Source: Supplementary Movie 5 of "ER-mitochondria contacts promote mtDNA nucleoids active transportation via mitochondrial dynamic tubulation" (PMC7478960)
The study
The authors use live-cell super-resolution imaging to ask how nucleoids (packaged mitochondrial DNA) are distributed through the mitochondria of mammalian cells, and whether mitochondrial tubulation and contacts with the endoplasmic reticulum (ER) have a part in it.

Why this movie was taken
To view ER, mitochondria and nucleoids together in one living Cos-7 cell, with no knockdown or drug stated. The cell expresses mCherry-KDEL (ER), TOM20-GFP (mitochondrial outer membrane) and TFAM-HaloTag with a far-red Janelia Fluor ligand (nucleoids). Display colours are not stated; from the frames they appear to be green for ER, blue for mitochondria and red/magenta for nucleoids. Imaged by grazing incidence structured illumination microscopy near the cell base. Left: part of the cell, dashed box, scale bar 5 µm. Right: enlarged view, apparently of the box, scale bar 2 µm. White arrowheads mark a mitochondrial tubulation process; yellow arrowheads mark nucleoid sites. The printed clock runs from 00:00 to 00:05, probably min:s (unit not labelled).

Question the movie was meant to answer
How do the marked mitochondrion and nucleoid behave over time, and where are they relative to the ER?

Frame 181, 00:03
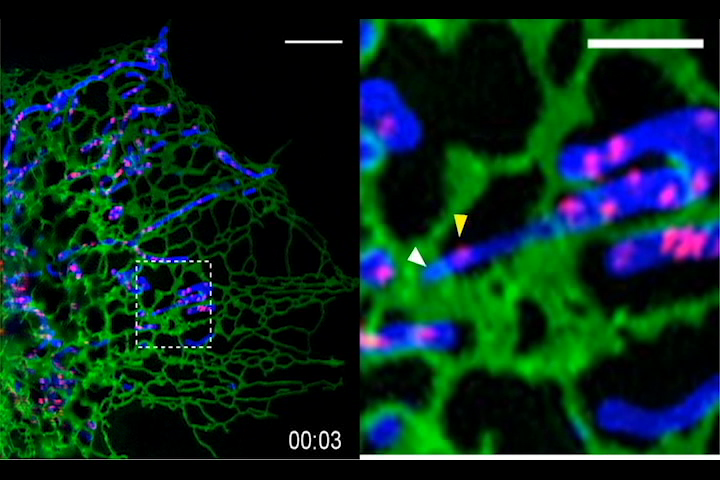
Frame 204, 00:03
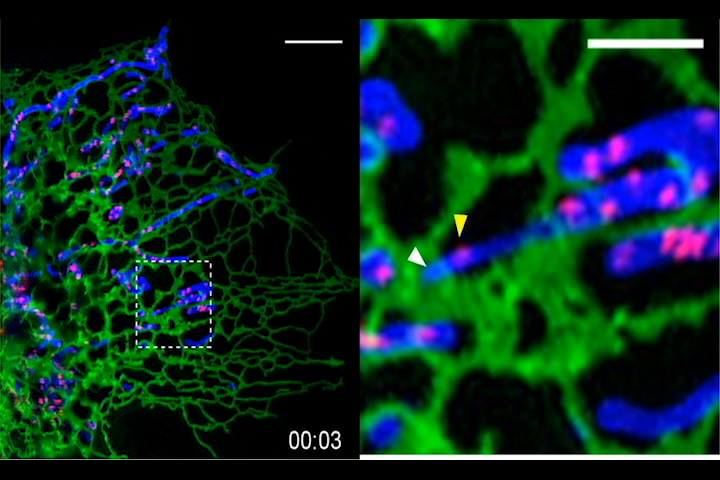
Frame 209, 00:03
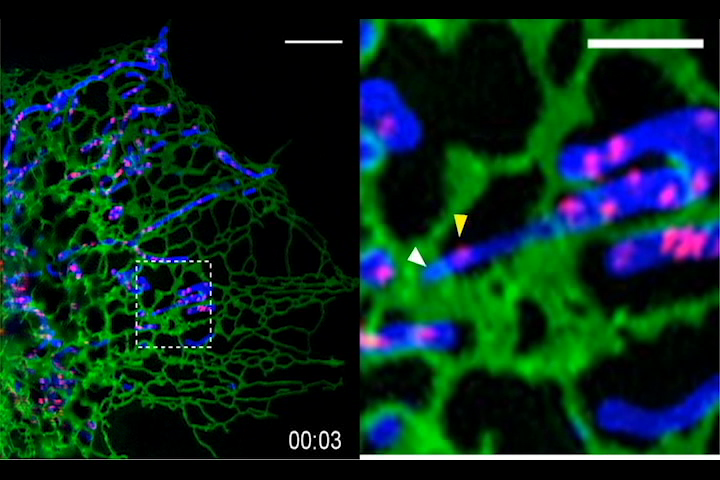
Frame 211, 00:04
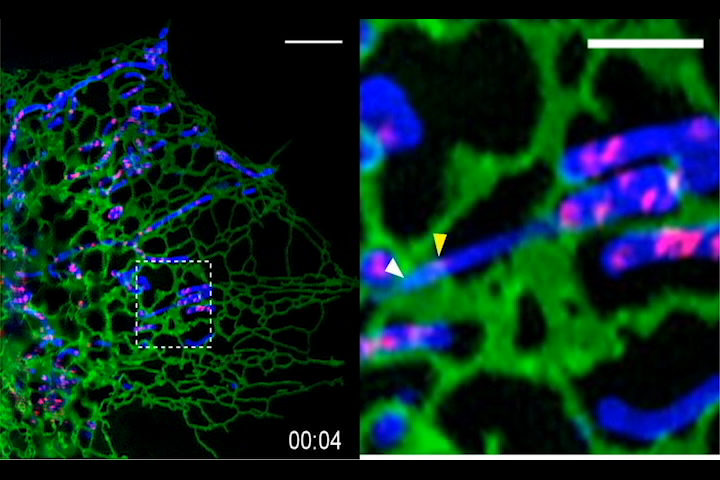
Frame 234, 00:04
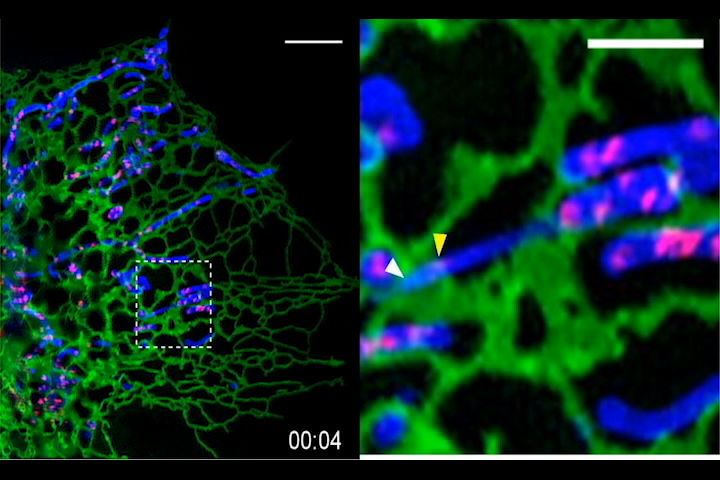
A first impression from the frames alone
The body's nucleoids appear to shift as a file toward the tubule, with an extra TFAM focus appearing at the far bend. Seen: the body shows about four main TFAM foci at 00:00 to 00:03. At 00:04 an extra focus appears at the bend, and the outer foci lie nearer the tubule than before. At 00:05 about five foci are spread along the body, the bend focus is gone, and the nearest TFAM signal stretches into the neck. The simplest matching by order moves most foci the same way by a few tenths of a micrometre. The adjoining arm shows no matching common shift, which argues against stage drift. Inference: once the tubule stays out, membrane and matrix may flow into it and carry a file of nucleoids, with one entering from the adjoining mitochondrion. This would go beyond one nucleoid riding in a tip, and it qualifies the note that the other nucleoids simply stayed in the body. Doubts: identities are matched across only three time points, and a focus could instead have split or come into the imaged layer.

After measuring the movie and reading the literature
Two mitochondrial DNA packets shift toward a growing tubule
In one mitochondrion, two of five DNA packets, both at the far end of the parent body, appear to move about 0.7 µm in two seconds toward a thin tubule that the body has put out, while the other three move little more than a neighbouring mitochondrion does.

The paper shows single nucleoids, the packages of mitochondrial DNA, riding thin tubules. The first reader asked whether those left in the parent body also shift toward the tubule. The tests that would show flow or pull, a matrix mark and faster imaging, are not available, and one control went partly against the claim. The count is one mitochondrion and six images, 1 s apart.

Positions do change as described, with three corrections. First, the 'extra' bend focus need not be new: a focus sits in the adjoining stretch at 00:00, 00:01 and 00:03. At 00:02 it is outside the enlarged view, and the left panel shows a faint spot just beyond the box. Second, the motion reverses: four body foci move 0.11-0.19 µm away at the 00:02 retraction and come back afterwards. Third, this is not a uniform file. From 00:02 to 00:05 the three foci nearest the tubule move 0.28-0.42 µm and the fourth 0.91 µm, so they bunch together; none passes the neck.

The controls divide the result. Distant ER is still. But a lower mitochondrion that looks separate moves with the same signs and by 0.21 µm, so much of the motion of the near foci may be local organelle movement. Two arm foci do not follow, while the arm's third focus moves 0.26 µm along the same axis over the last two steps. The far two body foci move more than the neighbour and the ER landmark, about 0.7 µm in 2 s; 5 of 291 two-step tracks in the cell exceed 0.6 µm, a coarse comparison that undercounts long moves. These two were chosen after looking, were matched by hand, and did not move toward the tubule during its first extension. The nearest focus also dimmed, so depth change or splitting cannot be ruled out.

My reading is local movement plus internal motion of two of five foci. Motion unrelated to the tubule, already reported in Movie 3, is a serious rival. Flow is the weaker one, because the farthest foci move most.

Other movies do not support a general rule. In Movie 2, one of three enlarged tubules takes up a second nucleoid and two leave others at the base. In Movie 1 the marked nucleoid stays put in two of two events. Supplementary Fig. 6c follows only the tip nucleoid and crops out the bend. Force-driven mtDNA redistribution and rare fast nucleoid moves are known. What is left is one modest case of known motility, with its cause untested.

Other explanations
1. Matrix or membrane flow carrying the whole file (about 0.12). For: F1-F3 change sign with extension and retraction where the tip was measured, 00:00-00:03 (536, 444, 504, 422 px). Against: an apparently unconnected mitochondrion has the same signs; the farthest foci move most; F4 and F5 did not follow the first extension; no focus passes the neck. No matrix marker.
2. Directed or diffusive motion of F4 and F5 unrelated to the tubule (about 0.23). For: the paper reports directed nucleoid motion in a static network (Movie 3). Against: both move the same way during sustained extension, which could be chance.
3. Mismatched identities, splitting or depth change (about 0.15). For: 1-s sampling, F1 intensity loss, F4 passing below F3, weak extra peak at 00:04; at 00:05 the focus at 659,191 could be F4 rather than F5, with another focus gone or split. Against: five foci can be matched at five of six times without any gain or loss, and a bend focus is seen before 00:04.
4. Stage drift, repeated frames: rejected. Motion artefact in the SIM exposure may distort shapes, untested.

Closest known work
Nearest: PMC7478960 (source, opened): same event; nucleoids riding tubules and directed motion in the network. Left as new: only that two far-end body foci moved during sustained extension, in one mitochondrion.
PMC10998583 (opened, passages): pulling makes tubules and redistributes mtDNA, most nucleoids staying in the body; body foci are not tracked in the passages read.
PMC6143240 (opened, passages): SIM tracking, mean speed 0.042 µm/s, few fast directional displacements per field; no tubule link.
PMC13627768 (opened, passages): review; pearling and nucleoid spacing, a different shape change.
PMC8610998 (opened, passages): semi-regular nucleoid spacing; no tubulation-linked motion in the passages read.

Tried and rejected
Phase correlation with default normalisation gave near-zero shifts everywhere and was unreliable; replaced by plain cross-correlation checked on an imposed shift. Straightened profiles agreed on the bend focus: 5.85, 5.83, absent, 5.63, 5.18, 4.92 µm. Automatic tip detection failed and the connected component merges with a neighbour at 00:04-00:05, so no correlation of foci with tubule length over all six times. Left-to-right panel mapping in a check was approximate. Movie 2 foci were judged by eye: small panels, 1-5 s spacing.

